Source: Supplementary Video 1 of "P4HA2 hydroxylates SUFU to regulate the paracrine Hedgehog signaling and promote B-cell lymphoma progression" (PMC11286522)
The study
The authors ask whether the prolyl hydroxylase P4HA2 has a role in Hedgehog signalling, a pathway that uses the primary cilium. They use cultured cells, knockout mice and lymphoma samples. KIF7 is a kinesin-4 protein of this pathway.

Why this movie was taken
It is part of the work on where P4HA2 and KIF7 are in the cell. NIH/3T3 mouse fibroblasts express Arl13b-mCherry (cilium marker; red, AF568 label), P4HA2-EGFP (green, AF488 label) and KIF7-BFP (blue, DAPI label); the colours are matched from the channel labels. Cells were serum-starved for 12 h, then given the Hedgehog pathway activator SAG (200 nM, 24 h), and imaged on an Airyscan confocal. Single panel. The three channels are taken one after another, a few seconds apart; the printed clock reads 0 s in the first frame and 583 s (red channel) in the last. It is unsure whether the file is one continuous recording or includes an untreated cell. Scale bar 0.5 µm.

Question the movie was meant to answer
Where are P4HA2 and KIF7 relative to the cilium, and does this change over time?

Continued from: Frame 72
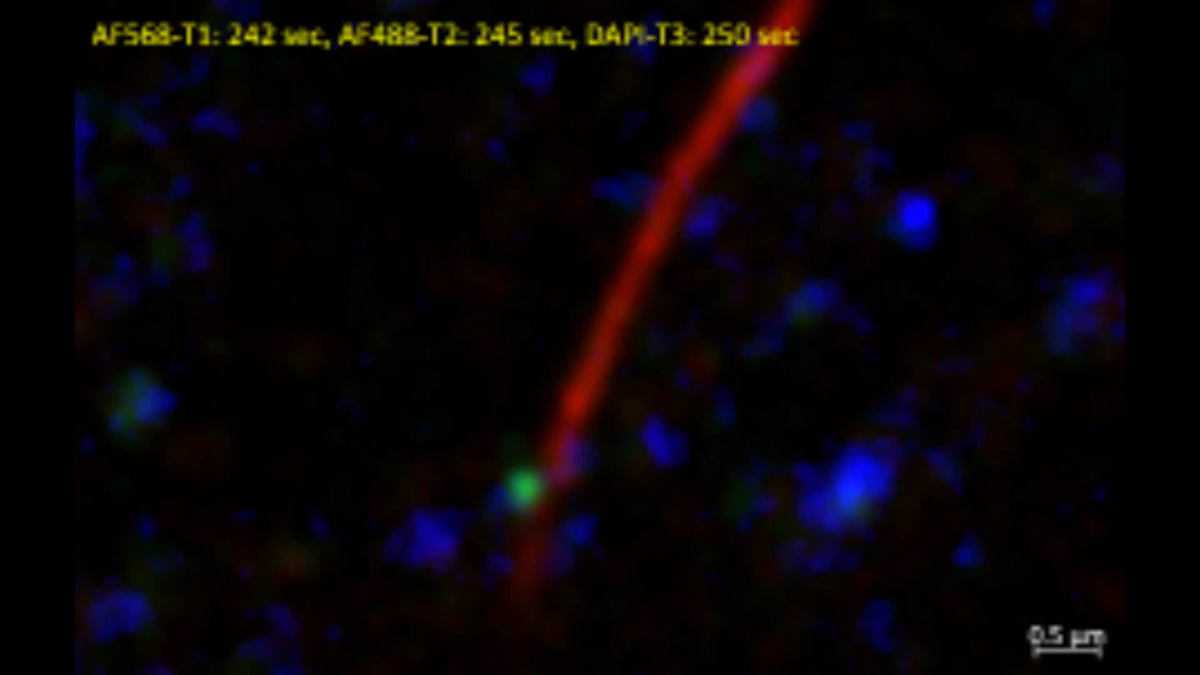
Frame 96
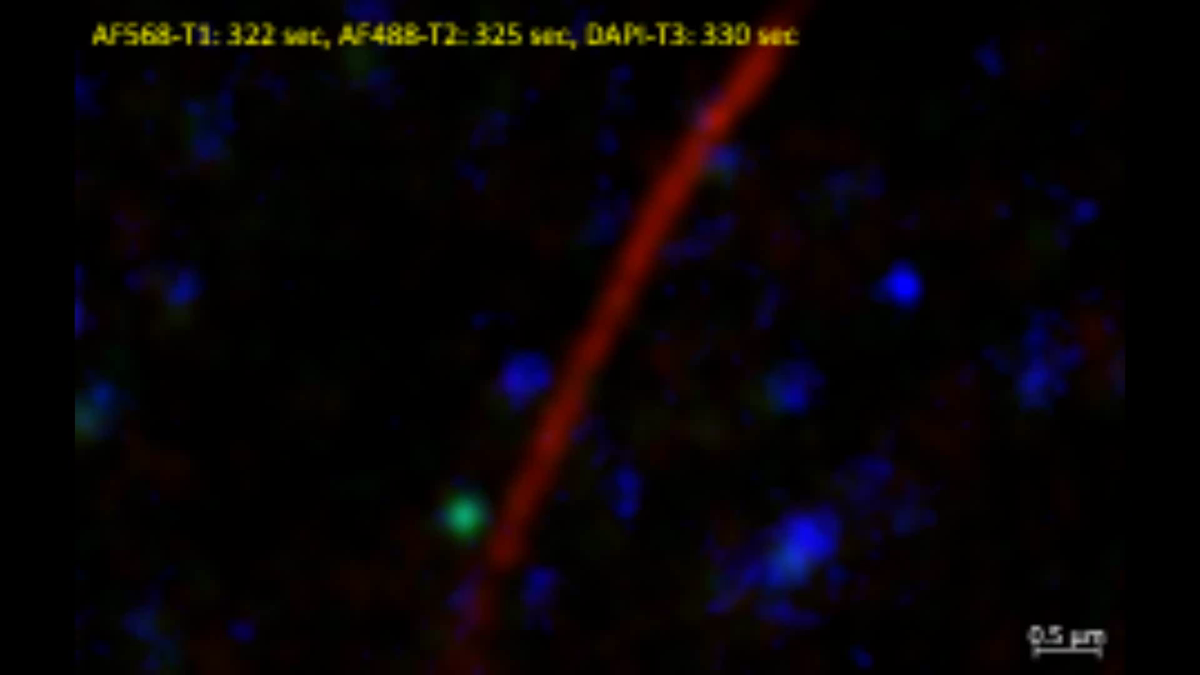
The P4HA2–KIF7 structure stays at the cilium and then steps off it. It lies on the shaft's midline at 262 and 282 s, then moves about 0.3 µm away by 302 s and stays roughly 0.4 µm off. The large KIF7 cluster hardly moves during that step and the lower shaft swings slightly the other way, so passive flow does not explain it. Release from a weak tether, diffusion or brief transport would all fit. Some 80 s at or near the shaft makes transient tethering plausible, though a path above or below remains possible.

KIF7 stays with P4HA2 after departure, first on its cilium-facing side and then closely overlapping, which strengthens shared travel without showing binding. A bright KIF7 cluster without visible P4HA2 stands higher up beside the shaft by 262 s. It may be the one that approached from the far side, though one part of that KIF7 group could instead have joined P4HA2. It then keeps about 0.3–0.45 µm from the shaft's midline for the next 60 s. The cilium straightens and more of its faded end comes into view, probably by tilting or sliding, since growth would be too slow. Neither protein accumulates along it.

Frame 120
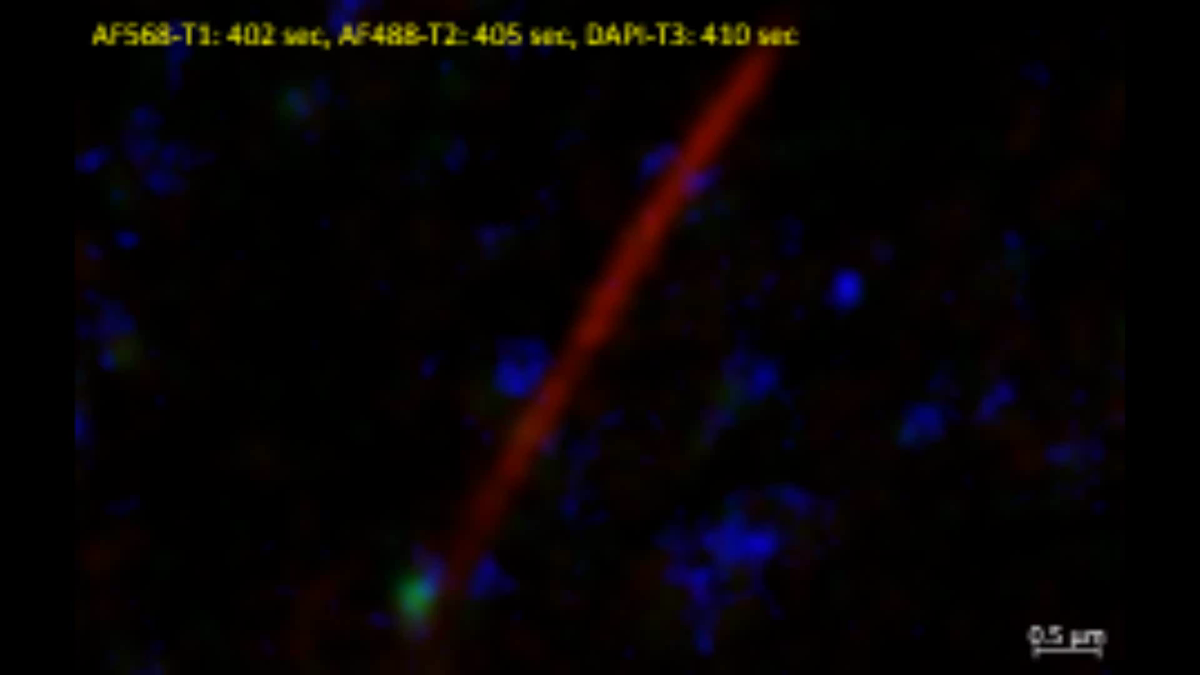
The P4HA2–KIF7 structure now travels alongside the cilium toward its faded end, about 0.7 µm in 80 s, most of it between 342 and 383 s. KIF7 clusters across the shaft shift 0.3–0.5 µm sideways with little lengthwise motion, so flow explains only its sideways part. The remaining 0.5 µm or so parallels the cilium, fitting sliding under a loose tether, slow transport along a neighbouring track, or diffusion. The gap narrows from about 0.4 to 0.2 µm as the lower shaft swings about 0.2 µm the same way, so the departure by 322 s was not a lasting release.

KIF7 overlap loosens, leaving KIF7 on the cilium-facing side. It trails the travel direction, so channel delay does not easily explain the offset; partial separation or carrier rotation could.

KIF7 repeatedly overlaps one stretch of the upper shaft, then flanks it, without clear P4HA2. This suggests local contact or crossing, not ciliary accumulation. The faded end dims, probably by tilting out of focus.

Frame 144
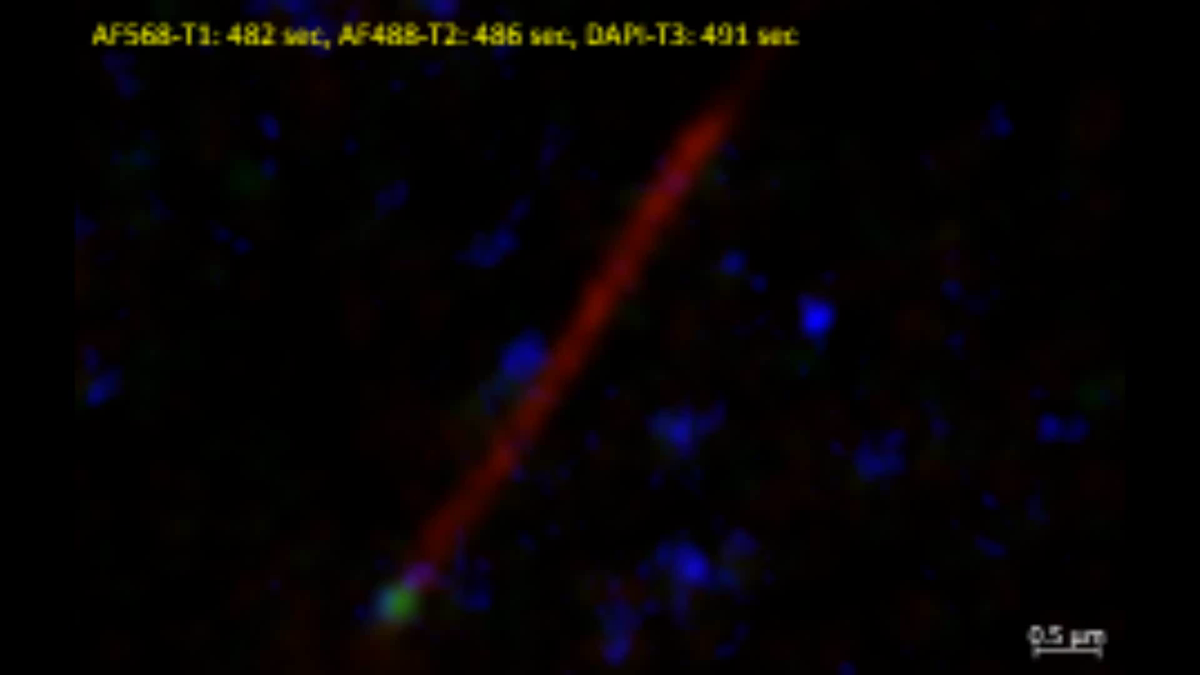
The P4HA2–KIF7 structure mostly holds its place while the cilium swings onto it. It jitters, ending only about 0.15 µm away, whereas the lower shaft moves roughly 0.2 µm toward it and several KIF7 clusters across the cilium sweep 0.3–0.6 µm the same way. This could mean confinement or loose tethering near the cilium, but the KIF7 cluster higher up on the structure's own side also misses that sweep, ending less than 0.2 µm from where it started. The flow may simply be weaker on that side. The lengthwise travel of the last interval does not continue.

P4HA2 now sits in line with the shaft, just beyond the visible Arl13b end. This resembles tip localisation, but faint Arl13b extended past the structure at 423–442 s, so the apparent end probably reflects tilting out of focus; the opposite end dims too.

KIF7 overlaps P4HA2 at 423–442 s, then largely clears it; by 482 s a KIF7 punctum overlaps the visible end beside it. This could be partial separation or a different punctum. Higher up, faint KIF7 stays over nearly the same stretch of shaft throughout, making local attachment more plausible than simple crossing. Neither protein spreads along the cilium.

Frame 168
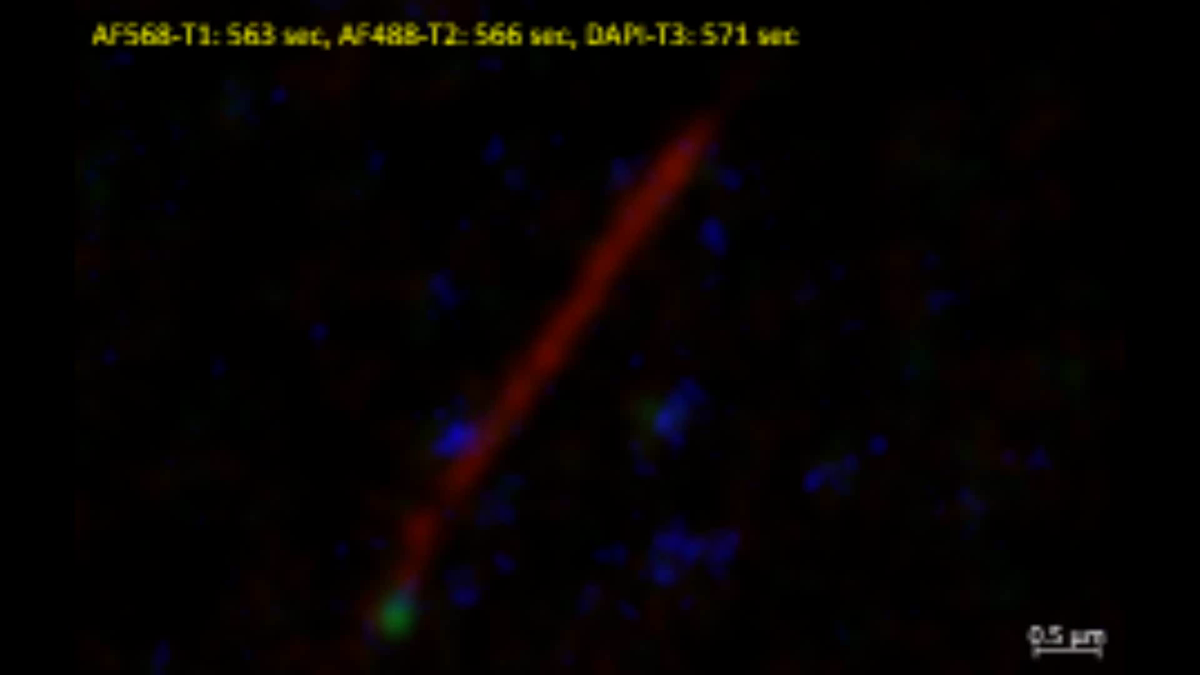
A KIF7 cluster creeps along the cilium's side toward the faded end, about 0.8 µm in 80 s, with over half of this in the first 40 s, while the P4HA2 structure ahead stays within about 0.2 µm of its place. The large KIF7 clusters across the shaft move only about 0.1 µm, so general flow does not explain this lengthwise path. Interrupted transport on a neighbouring track, sliding under a loose tether or local deformation could; known mammalian intraflagellar transport is usually far faster.

P4HA2 remains at the visible Arl13b end as the shaft swings 0.15–0.2 µm and its last stretch bends toward the spot. That resembles a tip, but faint Arl13b again extended past P4HA2 at 503 s, favouring a lasting position beside or over the cilium.

KIF7 overlaps P4HA2 clearly at 523 s and only faintly by 563 s. Upper-shaft KIF7 now mostly flanks the cilium, weakening my suggestion of local attachment. Neither protein accumulates along the shaft.

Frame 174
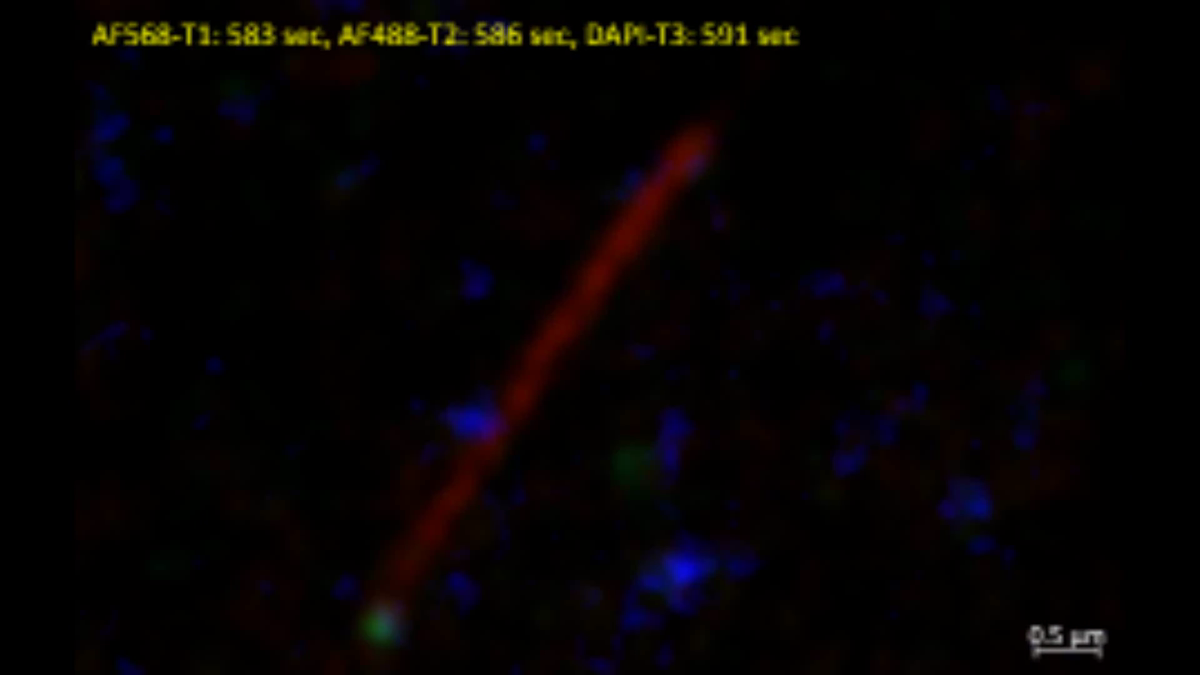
P4HA2 and KIF7 overlap more strongly again at the visible Arl13b end, with KIF7 on the cilium-facing side. The P4HA2 structure moves only about 0.15 µm, and the shaft's last stretch straightens and stays beside it, so loose tethering or confinement there remains plausible. Earlier Arl13b extension past P4HA2 still argues against calling this the true tip. The opposite end, which left the field at the start, now also fades inside it with a faint continuation, so the whole shaft has probably tilted or sunk relative to the focal plane.

The KIF7 cluster beside the shaft reverses, moving about 0.2 µm away from the faded end and touching the shaft's edge. A nearby KIF7 punctum shifts similarly while the shaft there barely moves, so local cytoplasmic motion may explain much of it; sustained one-way transport now looks less likely. Across the cilium, a faint P4HA2 patch separates to about 0.35 µm from its KIF7 neighbour, unless it is a different patch.

Overall, P4HA2 and KIF7 meet repeatedly beside this cilium, but neither spreads along it. Shared carriers or transient tethering are possible; binding, ciliary entry and a SAG effect are not shown.

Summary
This fibroblast carries a primary cilium, its membrane marked by Arl13b. In other work, KIF7 concentrates at the ciliary tip when Hedgehog signalling is on [PMC12440355], whereas P4HA2 is best known inside the ER. Here both occupy mainly separate cytoplasmic puncta. The brightest P4HA2 structure, if it is the same one throughout, starts a little over 2 µm from the nearest part of the shaft, is still 1.6 µm away at 82 s and 0.7 µm at 162 s, and appears to touch the shaft at 202 s. It lies over or at the edge of the shaft at 222–282 s, stands about 0.4 µm off at 302–322 s, then moves alongside toward the cilium's faded end. From 463 s it stays near the visible Arl13b end. KIF7 overlap with it varies, but from 162 s its position always holds more KIF7 signal than about 95% of nearby positions, which chance crowding would not readily give; the faintest late overlaps could include signal leaking between channels.

Flow accounts for much of the motion. Between 102 and 202 s the structure moves about 1.5 µm sideways, of which about 1 µm is not shared with the large KIF7 cluster on the same side, so diffusion, interrupted transport or capture must supply that part. From 222 s to the end, the structure and that cluster, now across the shaft, each move nearly 2 µm the same general way, and the lower shaft swings about 1.3 µm with them. All three signals weaken, probably through bleaching or focus change, so later losses of overlap are less certain.

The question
The movie answers this partly. P4HA2 and KIF7 are mostly outside the cilium and meet repeatedly beside it. Their positions do change: the main P4HA2 structure goes from distant (0–82 s) to near (162 s), in contact or crossing (202–282 s), and finally to the visible end (463–583 s), overlapping KIF7 at 523 and 583 s. A bright KIF7 cluster without visible P4HA2 also comes near the shaft by 262 s, apparently against the general flow, and remains within about 0.5 µm of it to the end. Neither protein spreads along the shaft. Ciliary entry and tip localisation remain unproven, because faint Arl13b extended past the structure at 423–442 and 503 s, and neither true end is identified. Overlap does not show binding, and one cilium without an identified untreated control cannot show a SAG effect.

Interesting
First, P4HA2 appears as sparse puncta rather than an ER network. These could be ER-derived carriers, lysosomes or overexpression aggregates. The pattern is clear, its identity unknown. Endogenous tagging with ER, lysosome and vesicle markers would test this. Because KIF7 is cytosolic, P4HA2 inside a lumen could not bind it directly; protease protection would show which side P4HA2 occupies.

Second, the P4HA2 structure and a KIF7 cluster both linger beside the cilium for some 300 s. A tether or a ciliary-pocket compartment could hold them, but shared drift carries shaft and surroundings the same way, and the KIF7 cluster also misses the stronger flow across the shaft at 402–482 s, so a tether is not required. My confidence in one is low. Fast three-dimensional imaging with simultaneous channels, then correlative electron microscopy, could separate attachment from a position above or below; microtubule or actin inhibitors would test transport.

Third, KIF7 puncta remain mostly cytoplasmic despite SAG, with no visible tip enrichment. The tip may be out of view, or some BFP-channel puncta may be autofluorescent; confidence in any signalling meaning is low. BFP-free cells, a tip marker, and untreated and SAG-treated cells would decide.

